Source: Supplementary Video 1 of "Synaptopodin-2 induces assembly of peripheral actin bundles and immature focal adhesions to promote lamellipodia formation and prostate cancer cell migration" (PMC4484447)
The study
The authors use retroviruses to make human PC3 prostate cancer cells, which have very low levels of Synpo2, stably express it (isoform Synpo2As, myc-tagged). They compare these with mock (empty vector) cells after serum stimulation, looking at the actin cytoskeleton, focal adhesions and migration.

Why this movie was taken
It is the basic live comparison of the two cell populations. Cells were serum-starved, then given serum, and filmed by DIC (transmitted light, no fluorescent marker) at 20x and 37 °C. Two fields are shown side by side; the panels carry no name labels, but from the caption order the left is probably mock and the right Synpo2. Frames are 1.5 min apart for 2.5 h, starting 10 min after serum addition; each panel has its own printed clock, which starts near zero at the start of filming. Scale bar 10 µm.

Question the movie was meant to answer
Do cell shape, cell-edge behaviour and movement differ between PC3 cells with and without added Synpo2 after serum stimulation, and if so how?

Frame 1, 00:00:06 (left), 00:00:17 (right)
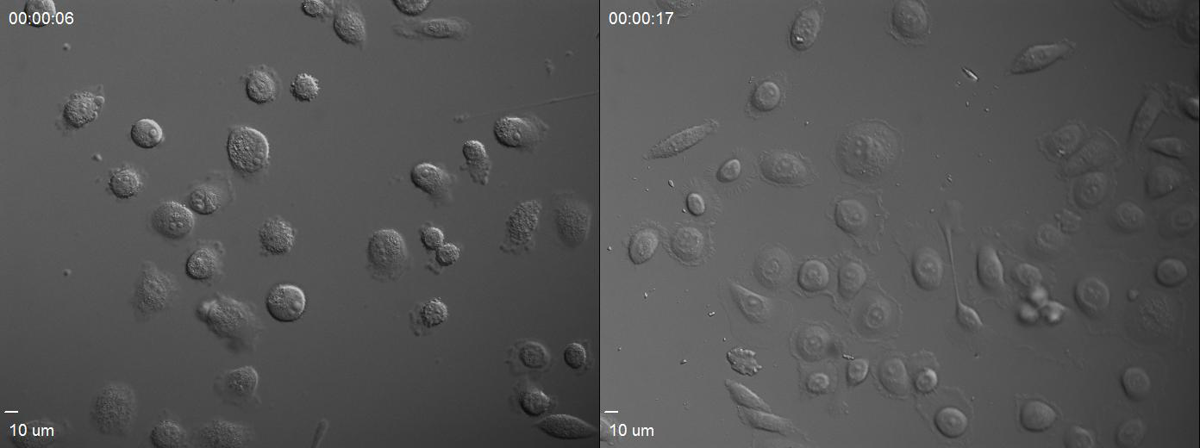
These are PC3 prostate cancer cells, which crawl by coupling actin dynamics to integrin adhesions. Actin polymerisation, largely driven by Rac and Arp2/3, pushes out thin lamellipodia. RhoA-driven myosin contraction tensions stress fibres and focal adhesions, but where the cortex detaches from the membrane or ruptures, pressure can push out blebs instead. Serum feeds both arms: its growth factors favour Rac, and its lysophospholipids such as LPA strongly activate RhoA. Synpo2 binds actin filaments and partners such as α-actinin and filamin, so adding it may change how this contractile force is organised and passed to the substrate.

About 10 minutes after serum, the populations already look different. In the presumed mock field, many cells are compact and rounded, and several carry knobbly, bleb-like surfaces, suggesting high cortical contractility with limited spreading; some also have faint, ragged fringes. In the presumed Synpo2 field, many cells lie flatter, with nuclei and nucleoli clear inside a broad thin lamella, while others are spindle-shaped and at least one is heavily knobbled. The difference could predate serum, and focus and cell density also differ between fields. A single frame cannot show whether the protrusions are blebbing, ruffling or moving the cells; that needs the next frames.

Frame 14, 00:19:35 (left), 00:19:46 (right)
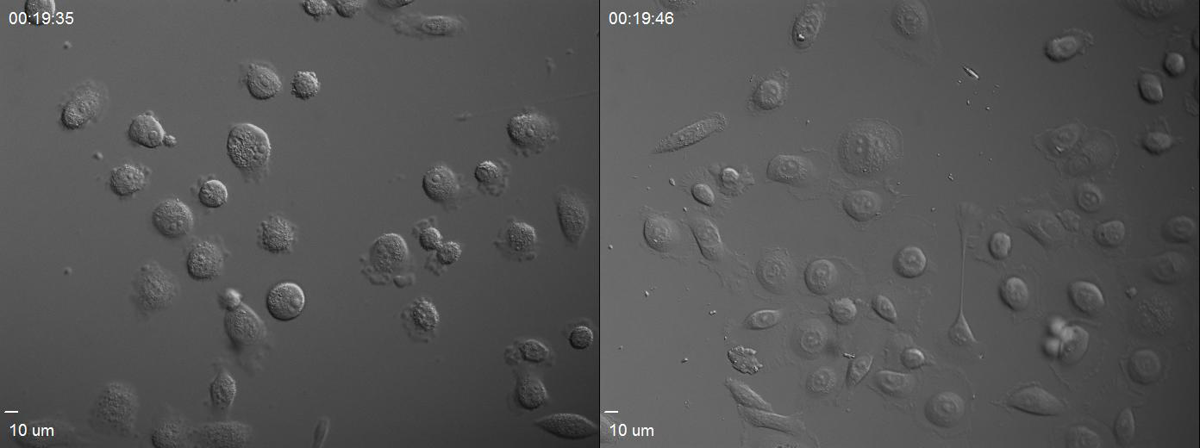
The two populations now differ in how they push out their edges. The presumed Synpo2 cells keep broad, sheet-like lamellipodia working around them, as expected of polymerising branched actin. Even cells whose bodies thicken into compact ovals stay inside these sheets, whose ruffled rims advance, fold back and re-form. Near the field's edge, elongated cells become teardrops, then round up as they move behind a thin front, probably because myosin pulls in a rear that has released. A neighbour's long process straightens and lengthens slightly. Its body moves away behind its own thin sheet, while the far end stays anchored and keeps reshaping its fan.

The presumed mock cells bleb instead. Round bulges a few micrometres across swell from their margins and are often gone within one or two frames, so each lasts roughly 1.5–3 min, while the bodies shift little. In other cells a bleb starts without actin, then a new cortex assembles and its contraction pulls the bleb back (PMC3989058). One bulge, formed by about 0:06, persists instead and turns knobbly. A few mock cells also carry a thin rim, so the contrast is not absolute.

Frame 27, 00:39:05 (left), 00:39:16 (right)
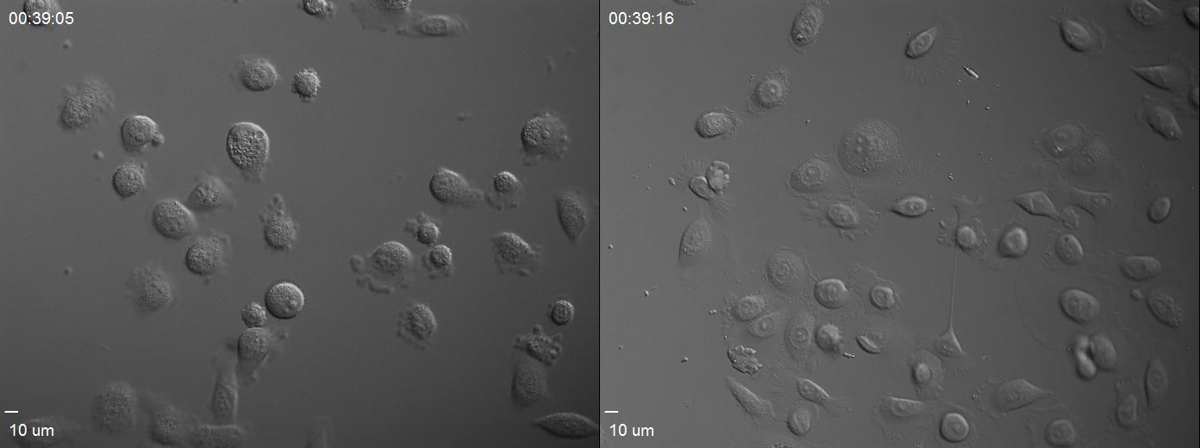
The presumed Synpo2 cells are now crawling behind wide lamellipodia, probably Rac/Arp2/3-driven and coupled to adhesion and rear release. In the middle of the field, one round cell stretches into a spindle lying across its own path and moves roughly 45 µm, near 2 µm/min. Its leading sheet reaches about 30 µm ahead of it, like the transverse body and broad lamella of a gliding keratocyte. By 0:37 fine radial ribs cross such sheets. A cell near the field's margin, whose body narrows to a spindle, carries the clearest ribbed crescent. The ribs could be actin bundles or folds, which DIC cannot tell apart. Ovoid neighbours keep ragged sheets around their bodies.

The tethered cell's process stays taut while its far fan narrows and branches. Another cell reaches that fan and slows there, its own margin spread around the process, perhaps through contact.

Most presumed mock cells still cycle blebs around their margins with little net travel. A few shift by about 10–20 µm, and one compact cell flattens, so they are not immobile. Protrusion is less often converted into sustained translocation here, probably because blebs grip the substrate poorly, although adhesion and force are not visible.

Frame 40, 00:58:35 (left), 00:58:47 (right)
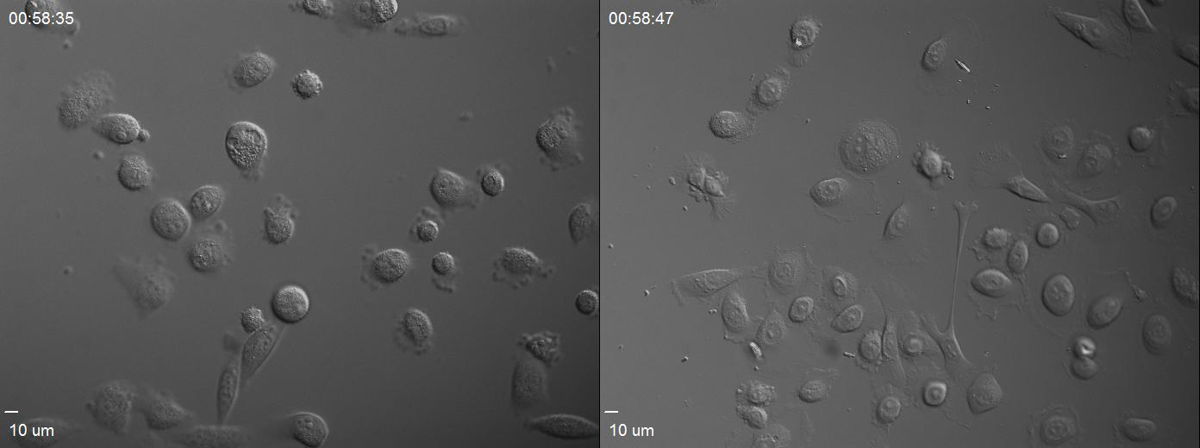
The presumed Synpo2 cells keep travelling with wide lamellipodia, but one shows that this mode can switch. The mid-field spindle rounds up at about 0:48 and moves on by about 35 µm. At 0:52 it is a compact body ringed by a ribbed sheet; by 0:58 the sheet is gone and its surface is covered in blebs. Such a switch is expected if the edge's actin network or its grip fails while contraction stays high, but neither is visible here. Blebbing is therefore not exclusive to the mock field. Its former neighbour becomes compact and then spindle-shaped, travels roughly 45 µm and keeps a broad thin sheet beside it throughout.

The cell at the tether's fan leaves by about 0:48, so its slowing there was only a pause. The tether's far end then thickens into a forked foot while staying anchored, probably as its fan retracts or cytoplasm enters the process. Its cell body lies beside neighbours that have flattened or moved in, forming a loose row.

Most mock cells hold position with blebs cycling at their margins. One with a persistent bulge elongates and shifts by 10–20 µm, and others stretch into spindles, so polarity is possible here too, but sustained travel remains rare.

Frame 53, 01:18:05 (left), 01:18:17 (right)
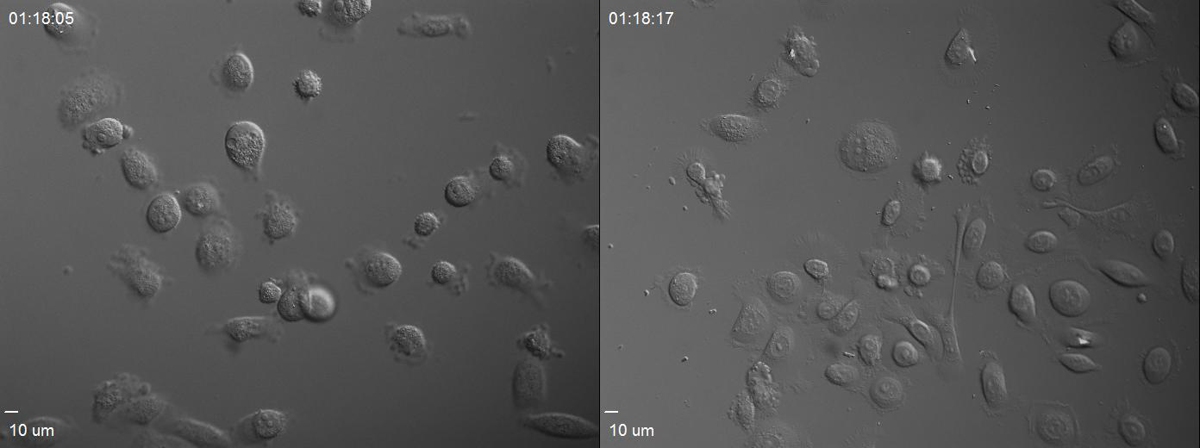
Rear release now lets some presumed mock cells travel too. Two spindle-shaped mock cells abruptly shorten between about 1:04 and 1:09, their bodies shifting roughly 25–30 µm toward a smooth, round neighbour. Stored tension probably pulls the bodies forward as the rear detaches. One then tucks against that neighbour. The other creeps on by another 15 µm or so and spreads a broad edge, with blebs along it, across its path. Most other mock cells keep cycling blebs in place.

In the presumed Synpo2 field, a spindle next to the mid-field cluster shows the full crawling cycle. A ribbed lamellipodium nearly 30 µm wide stays spread ahead of it while its tail draws in, and the body covers about 35 µm from 1:02 to 1:09, near 5 µm/min. It then stops as a round body behind the same sheet. By 1:13 the sheet's rim is breaking into beads, and by 1:18 it has been replaced by blebs. Protrusion has thus switched mode as travel stopped, perhaps because contraction outlasts adhesion at the front. Another elongated cell rounds between 1:12 and 1:15. The largest flat cell barely moves, so spreading alone does not predict travel. The long tether still holds its far anchor.

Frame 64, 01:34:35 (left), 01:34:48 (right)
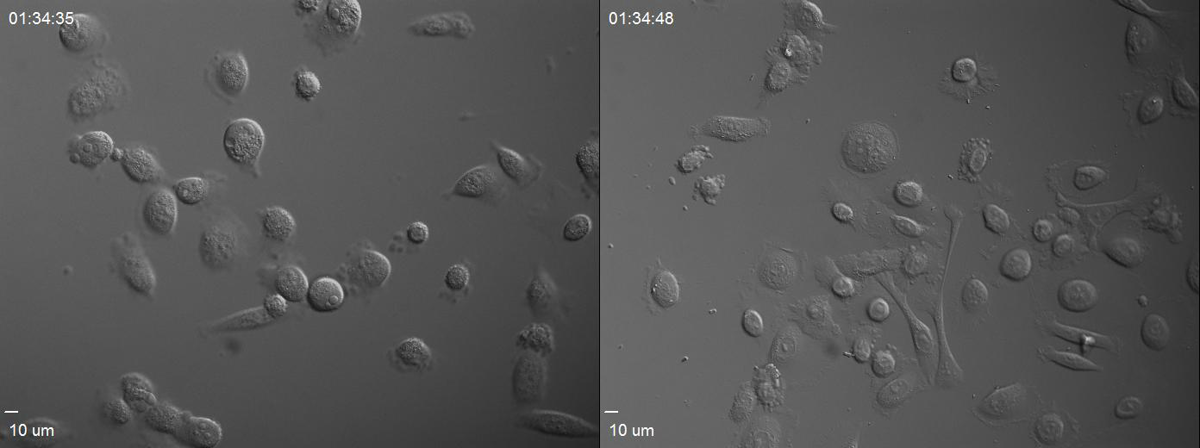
The presumed Synpo2 cells keep turning lamellipodial protrusion into travel. One small-bodied cell leaves the central cluster and covers about 50 µm, near 3 µm/min. Its ribbed fan spreads ahead of it for most of the way, so the cell is far wider than its compact body suggests. Nearby, a spindle holds its shape until about 1:28, then rounds within 3 min as its body shifts just under 20 µm. A thin strand still runs from it to the old rear attachment, as expected of a retraction fibre left behind when the rear lets go. Other cluster cells become teardrops by 1:24, sending fans and processes toward a broad flat neighbour. Two round up by about 1:31, while one keeps a process over 50 µm long beside the older tether, so release is local to each cell.

Mock cells also change state, mostly near where they were. One stretches along its neighbour, then shortens between 1:28 and 1:31. A ragged cell becomes smooth and rounder, so the fringe is reversible. The smooth sphere the runners reached comes back into focus but stays round. Two mock cells at the other side spread and elongate, so shape overlaps between the populations more than edge behaviour does.

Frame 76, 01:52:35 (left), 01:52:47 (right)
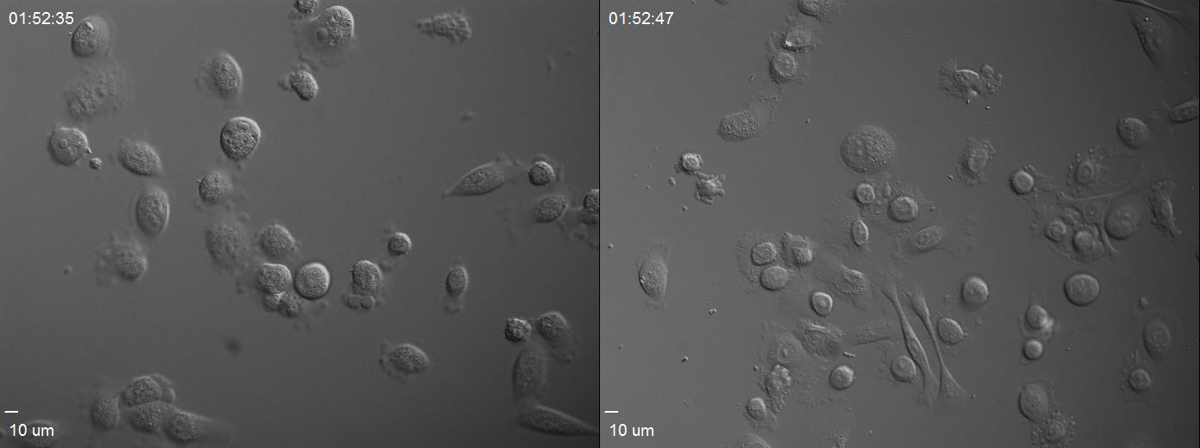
The long tether in the presumed Synpo2 field finally loses its far anchor between 1:46 and 1:48. Its process recoils by almost 50 µm within 1.5 min, showing that it was under tension, and briefly ends in a small knob. A thin side lamellipodium had already opened on the shaft by about 1:43. The recoil stops there, and by 1:52 this sheet has become the process's new ragged terminal fan, suggesting that it had formed a second adhesion that caught the process. The broad base barely moves, so this release shortens the arm without carrying the cell forward. The neighbouring spindle's fan also narrows to a frayed tip as the flat neighbour there shrinks.

Elsewhere, two parallel Synpo2 spindles round up between 1:43 and 1:46, probably as contraction overcomes adhesion. Several compact cells travel about 35–40 µm near 2 µm/min, so long processes are not needed for travel. Some end the interval with ribbed sheets around them, again a thin lamella rather than a long arm.

One mock spindle shortens by about 1:46, tucking against the cells beside the smooth sphere. Most mock cells still bleb and reshape near where they were.

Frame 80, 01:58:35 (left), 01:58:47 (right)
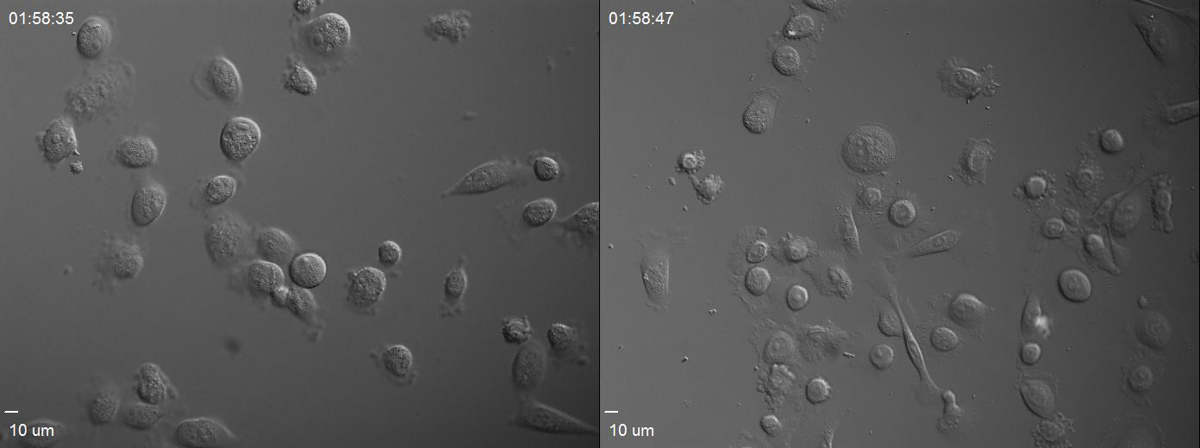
The presumed Synpo2 cell that lost its far anchor now loses the second hold too, and its process collapses. The ragged terminal fan detaches by 1:54 as the tip recoils about 40 µm into a rounded knob. It recoils about 20 µm more by 1:55, then slows, leaving a stub by 1:58. This supports the fan having been a second, tension-bearing adhesion. The slowing probably reflects stored tension running out, with myosin and membrane uptake into the knob taking over. Unlike after the first release, the broad base now shrinks into a compact body.

The neighbouring spindle stays anchored and its frayed tip reopens into a thin lamellipodial fan, so protrusion can resume at that end. A flat cell draws in its trailing end and rounds up against this spindle between 1:54 and 1:57, while two ovoid cells nearby elongate behind or beside thin sheets. Shape change is thus locally controlled and reversible.

Mock cells mostly remodel in place: their margins keep changing blebs from frame to frame, and the sphere stays round.

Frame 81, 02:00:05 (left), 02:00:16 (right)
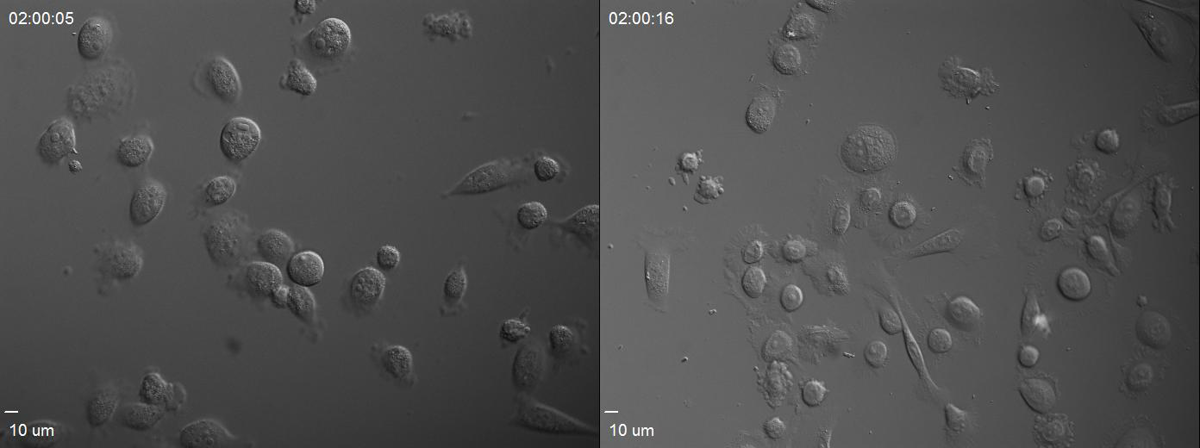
The presumed Synpo2 cell released from the long tether now finishes drawing in its arm: the remaining stub and knob merge into the body, leaving a compact teardrop. This continues the slow phase of retraction, probably through myosin contraction and membrane uptake rather than elastic recoil. The neighbouring spindle keeps its length and thin sheets at both ends, so its adhesions are probably still bearing load. Beyond its upper fan, a separate short spindle contracts into an ovoid and shifts roughly 15 µm, consistent with local loss of adhesion.

In the presumed mock field, one cell loses the blebs along its margin and shows a smoother outline, consistent with bleb retraction as the cortex reassembles. Others look only slightly smoother; the mock image dims abruptly in this frame, so a change in the recording may explain that. Most neighbours keep bleb-fringed margins that change shape within the 1.5 min. At the field's far side, one compact mock cell rounds further and moves only a few micrometres beside a neighbour whose pointed process already reached it. Mock bodies hold position, so surface remodelling again produces little travel.

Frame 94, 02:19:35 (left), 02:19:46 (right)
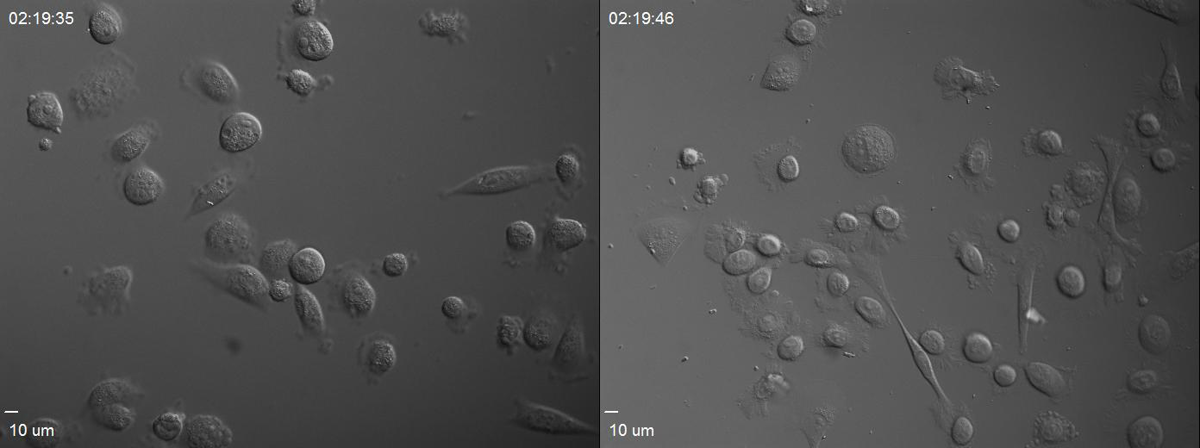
Protrusion, adhesion and rear release keep playing out independently in neighbouring presumed Synpo2 cells. The anchored spindle stays stretched and its process thins, with a lamellipodial fan at each end, so both ends probably still bear load. A compact cell moves roughly 45 µm up beside that process and then past it, with a second following about 40 µm, each near 2 µm/min. This could be contact guidance at first, or simply a shared direction.

Another spindle holds its long tail behind a very broad front sheet until about 2:09. The sheet then shrinks to a ragged edge, and by 2:13 the cell is an ovoid with a blebby remnant of its margin, its body hardly advanced. By contrast, an elongated neighbour with a ribbed front sheet rounds between 2:07 and 2:09 as its body shifts about 15–20 µm toward that sheet. Rear release probably yields travel only while the front sheet keeps its grip. The former tether cell is now a round body.

Presumed mock cells mostly remodel near where they were. One compact cell flattens into a pointed spindle, another elongates beside the unchanged sphere, and a third rounds, with blebs, after shifting about 20 µm. Shape states overlap; travel and the type of edge separate the populations better.

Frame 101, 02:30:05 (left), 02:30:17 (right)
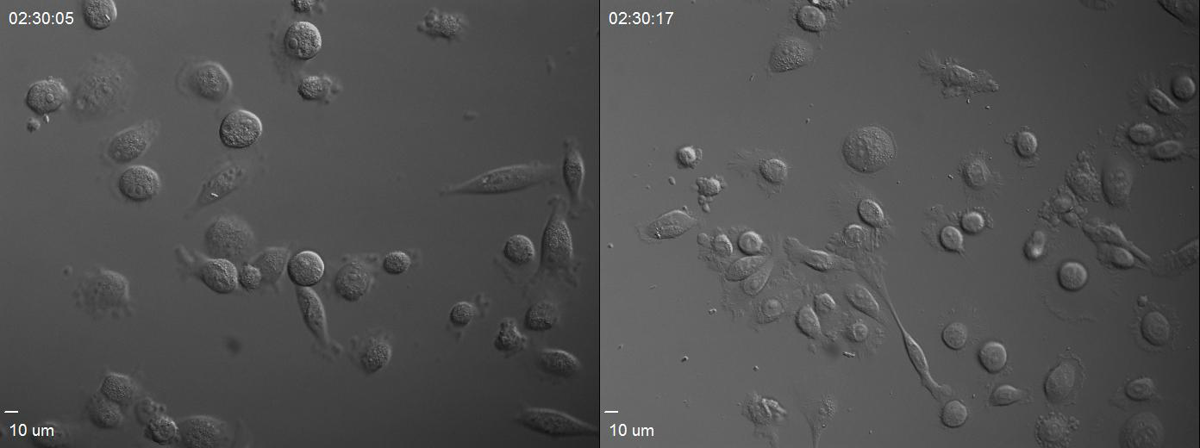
The presumed Synpo2 cells end the movie still converting built-up tension into rapid rear release. One thin spindle loses its rear end between 2:21 and 2:23 and rounds up by 2:27, drawn toward the end that still carries a thin sheet. A particle stuck to it rides about 45 µm, at first near 11 µm/min and then much more slowly, as expected if elastic recoil gives way to myosin-driven retraction. A ragged cell stretches, then rounds between 2:27 and 2:29 as its tail pulls in toward its spread front, beside a compact neighbour that has travelled about 25 µm towards it. The anchored spindle still holds both ends.

Mock cells can polarise and release too: two at the field's edge elongate into pointed spindles, with blebs at their tips, and one near the unchanged sphere shortens by 2:27, shifting about 20 µm. Most others stay put with blebs coming and going.

Overall, the presumed Synpo2 cells keep making broad, sheet-like lamellipodia and travel more, while mock cells mainly extend and retract round blebs. Both modes occur in both fields. Probably Synpo2 couples contractile actin to adhesion more effectively, but single, unlabelled DIC fields cannot show that.

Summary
PC3 cells move when actin-driven protrusions grip the substrate, myosin contraction loads those adhesions, and the rear lets go. After serum, which is known to stimulate Rac and RhoA, the two populations extended different edges. The presumed Synpo2 cells continually formed broad, sheet-like lamellipodia, reaching 20–30 µm beyond the cell body and often crossed by radial ribs; even compact bodies usually sat in such a sheet. Several crawled near 2 µm/min by 0:39, and one ran near 5 µm/min at 1:02–1:09 behind its sheet, which broke up into blebs once it stopped. A tether held for over 100 min, lost its far anchor at 1:46–1:48 and a second hold by 1:54, and was drawn in by 2:00. Another spindle released at 2:21–2:23. Presumed mock cells mostly extended and retracted round blebs, many lasting only 1.5–3 min, and stayed in place. Exceptions included two that shortened at 1:04–1:09, moving 25–30 µm, and others that became spindles late on. Tension, adhesion and signalling are inferred, because nothing was labelled.

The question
Yes for behaviour, not for cause. If the panel assignment is right, Synpo2 cells keep making large lamellipodia, travel further, and hold and release long processes, while mock cells mainly cycle blebs. In automated tracking, the median net shift over about 20 min was roughly 13 µm with Synpo2 and 7 µm in mock; about a third of Synpo2 tracks but under a tenth of mock tracks exceeded 20 µm. Blebs are clearest at 0:00–0:20, lamellipodia at 0:20–0:58 and 1:02–1:35, and release at 1:46–2:00 and 2:21–2:27. Blebbing Synpo2 cells and mock cells with thin rims or spindle shapes show that the difference is one of frequency. The 0:00 frame already differs, so serum dependence is untested. With one unlabelled field each and unequal density, the movie cannot establish mechanism. Elsewhere, carcinosarcoma cells bleb on weakly adhesive surfaces and form lamellipodia on strongly adhesive ones (PMC3989058), so stronger grip is one plausible route.

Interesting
1. The long Synpo2 process recoiled in two steps, stopping where a side lamellipodium had already opened on its shaft. That sheet may have formed the adhesion that caught it. I am confident of the sequence, moderately of the adhesion. Imaging paxillin and actin during laser cutting of such processes, with and without myosin inhibition, would test this and separate elastic from active retraction.

2. At least two Synpo2 cells swapped a ribbed lamellipodium for blebs within minutes, around 0:52–0:58 and 1:09–1:18, the second just after it stopped moving. Loss of front adhesion or of branched actin could flip the mode; in MCF10A cells Arp2/3 inhibition gives amoeboid-like protrusions and fewer nascent adhesions (PMC4072770). The switch is clear, the cause speculative. The ribs may be the radial actin bundles carrying Synpo2 behind the edge in the study's fluorescence movie. Imaging Synpo2, actin and paxillin through a switch would test both ideas.

3. The largest, round, granular cell in the Synpo2 field barely moved while its neighbours travelled. It might be polyploid or senescent, or simply so widely adherent that it lacks a clear rear. The immobility is clear; the explanation is speculative. DNA content, senescence markers and adhesion imaging, compared with size-matched mock cells, would separate these.

